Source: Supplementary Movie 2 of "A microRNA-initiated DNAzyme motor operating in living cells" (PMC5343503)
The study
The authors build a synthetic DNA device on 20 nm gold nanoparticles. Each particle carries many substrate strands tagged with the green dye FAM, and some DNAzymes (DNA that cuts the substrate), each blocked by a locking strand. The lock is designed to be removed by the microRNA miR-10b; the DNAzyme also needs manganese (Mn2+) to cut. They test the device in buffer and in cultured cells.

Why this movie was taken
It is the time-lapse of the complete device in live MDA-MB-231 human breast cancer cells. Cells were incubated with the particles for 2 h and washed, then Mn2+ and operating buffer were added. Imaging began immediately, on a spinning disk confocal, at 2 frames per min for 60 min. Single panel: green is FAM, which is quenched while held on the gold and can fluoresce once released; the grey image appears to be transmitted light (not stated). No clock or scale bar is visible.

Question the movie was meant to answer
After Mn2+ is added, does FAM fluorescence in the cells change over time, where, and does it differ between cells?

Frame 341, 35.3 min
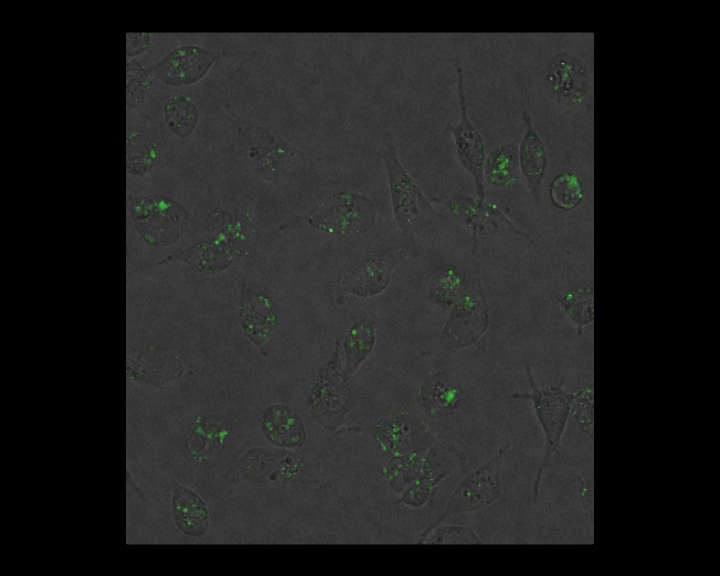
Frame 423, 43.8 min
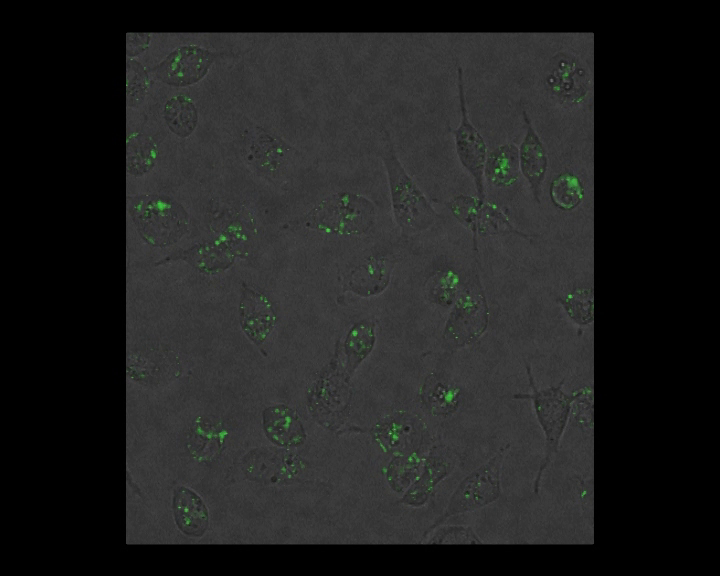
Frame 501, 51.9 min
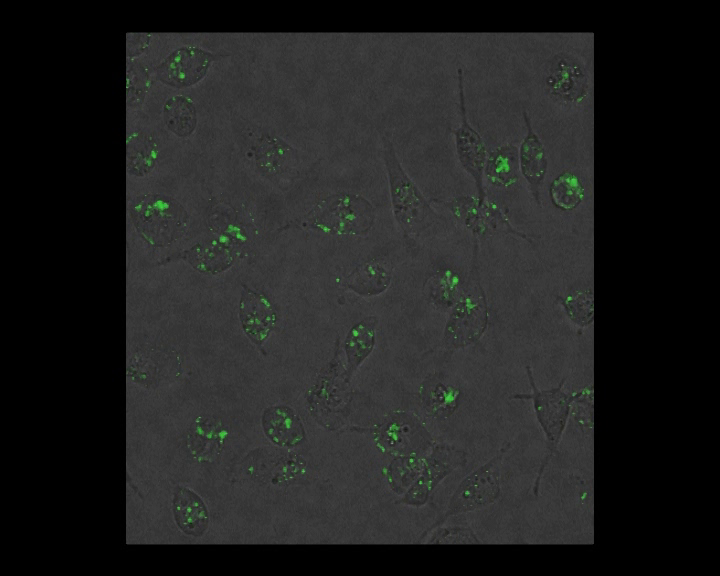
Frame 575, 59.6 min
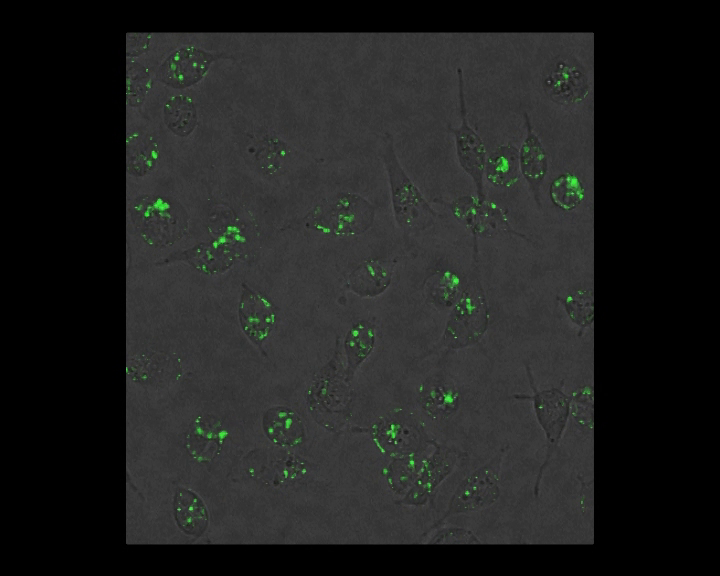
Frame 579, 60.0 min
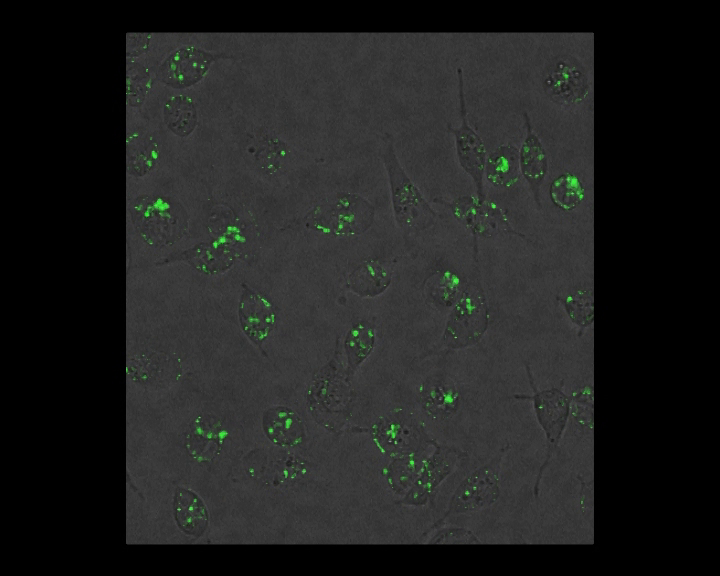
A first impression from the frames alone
Marginal puncta join into stable bars at the cell edge. Seen: the crowded group's upper cell changes from separate marginal puncta to a nearly continuous bar, and the lens-shaped cell develops elongated FAM strips on its margin that stay in place. Inference: this does not fit simple inward endosomal maturation, where signal should move toward the nucleus. Peripheral recycling endosomes, stalled clathrin or caveolar structures, or machines still bound to the outer membrane could each produce it. Surface release could not readily be driven by cytosolic miR-10b, so the location bears on what the reporter means.

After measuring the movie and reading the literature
Cell-edge strips do not steadily join up
Glowing strips at the edges of some breast cancer cells are real, but across 16 such strips there was no net lengthening while the signal doubled in brightness, and a reviewer of the paper had already asked whether edge signal comes from particles stuck on the outside.

Which side of the membrane the edge signal lies on cannot be tested in this movie: it has one optical plane, no membrane or endosome marker and no quencher. What can be tested is whether dots at the cell edge join into bars.

Breast cancer cells loaded with gold-borne DNA machines light up green after manganese is added. In the upper cell of the crowded group and in the lens-shaped cell, elongated FAM strips lie along the margin and stay with the cell. The upper bar drifts about 3 px, and the cell image there about 2 px.

Comparing frames 423 and 579 alone, the reader is right: strips are longer at the end. The frames between and before change the picture. The upper bar was already 15 px long at frame 301 and 17 px at 423, about 10-13 px in between, and 18 px at 579. The lens cell's main strip was a bar at 401, three dots at 423, longest at 453 and shorter at 579. Of four strips measured singly, three had been bar-like earlier and one, in a third cell, truly fills in. Taking all 16 objects that are elongated at the end, a choice that favours growth, 6 are longer than at 423, 6 shorter and 4 unchanged. Meanwhile field brightness roughly doubles. Brightening is not the whole story: one short strip brightens 4.6-fold, the upper bar's share of its cell rises from 0.16 to 0.23, and rescaled earlier frames often fail to reproduce the final bar.

The best account is closely spaced particle sites at the cell edge that brighten roughly in place and shift between dotted and continuous appearance, in a compressed file where a strip can be one colour block wide. Static peripheral DNA-gold after two hours is ordinary (PMC5460036), so lack of inward movement is weak evidence for surface binding. Mechanism is inferred.

The rims are visible in the paper's figures, and Reviewer 1 asked in print whether they mean particles stuck outside. The authors answered with free-DNAzyme and leakage controls, both negative. The first has no positive control for adsorbed particles and the text does not state that manganese was present, so some doubt remains. By eye, Supplementary Fig. 20b (mutant) appears to show the same cells as 20a (active); I note it and do not rely on it.

Verdict: strips confirmed, a general joining process not supported, and the location question already raised in the paper's review file. Low interest.

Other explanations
1. Machines bound outside the cell (about 25-30%). For: rim position, little movement. Against: the paper's free-DNAzyme control was dark (Supp. Fig. 25c) and no miR-10b leakage was detected, with a working positive control (Supp. Fig. 26). Weakness, my reading: the free-DNAzyme step has no positive control for adsorbed particles, used 200 pM for 20 min after PBS washes, and the text does not say Mn2+ was re-added. Untested here.
2. Stalled clathrin or caveolar sites, or recycling endosomes: compatible, cannot be separated from the best explanation; untested.
3. True joining into one structure (about 20-25%). For: third cell; end-frame comparison in the strips measured singly. Against: 6 longer and 6 shorter of 16.
4. Compression and display gain: contributes to apparent fusion, does not create the strips.
5. Focus or cell movement: the upper area shifts 2.1 px late in the movie, about when its bar looks continuous again; could explain part of its fluctuation. The lens cell does not shift, so drift does not explain it. Focus not measured.

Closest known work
PMC5343503 (source, opened with figures, supplement, reviews): same rim signal, and the same inside/outside question asked and partly answered. Left over: the time course of strips, which shows no net lengthening.
PMC5460036 (Liu 2017, opened, passages) is the nearest outside paper: DNA-coated 50 nm gold, single particles mostly around the membrane at 2 h, a low-motility membrane-bound stage, early endosomes near the membrane, clustering by vesicle fusion. Same: static peripheral DNA-gold. Differs: always-on dye, no strips.
PMC12203632 (opened, passages): DNA-gold punctate, endosomal, later degraded; no strips.
PMC6148028, PMC5511353 (clathrin plaques), PMC3323582 (caveolin-1 in MDA-MB-231): search openings only, not opened; leads.

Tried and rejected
Rescale test (earlier frame scaled to final brightness, fixed threshold): upper bar recovered from 301, 413 and 423 (17.2, 18.6, 17.1 vs 19.3 px) but not from 381, 443, 463 or 493 (9.9-11.5) and only partly from 401 (12.6); lens main recovered from 423 (10.2 vs 11.7); lens short recovered from 301 and 401 (9.8, 8.8 vs 9.2) but not 423 (4.5); third cell not from 423 (4.5 vs 16.0). So brightness alone does not explain every strip; shape also fluctuates.
Elongated-object counts rise with object number and depend on threshold.
Signal in the outer 4 px of a hull, 10 cells: falls in some (0.58 to 0.46; 0.85 to 0.62), flat in others; the hull depends on the signal, so no trafficking conclusion.

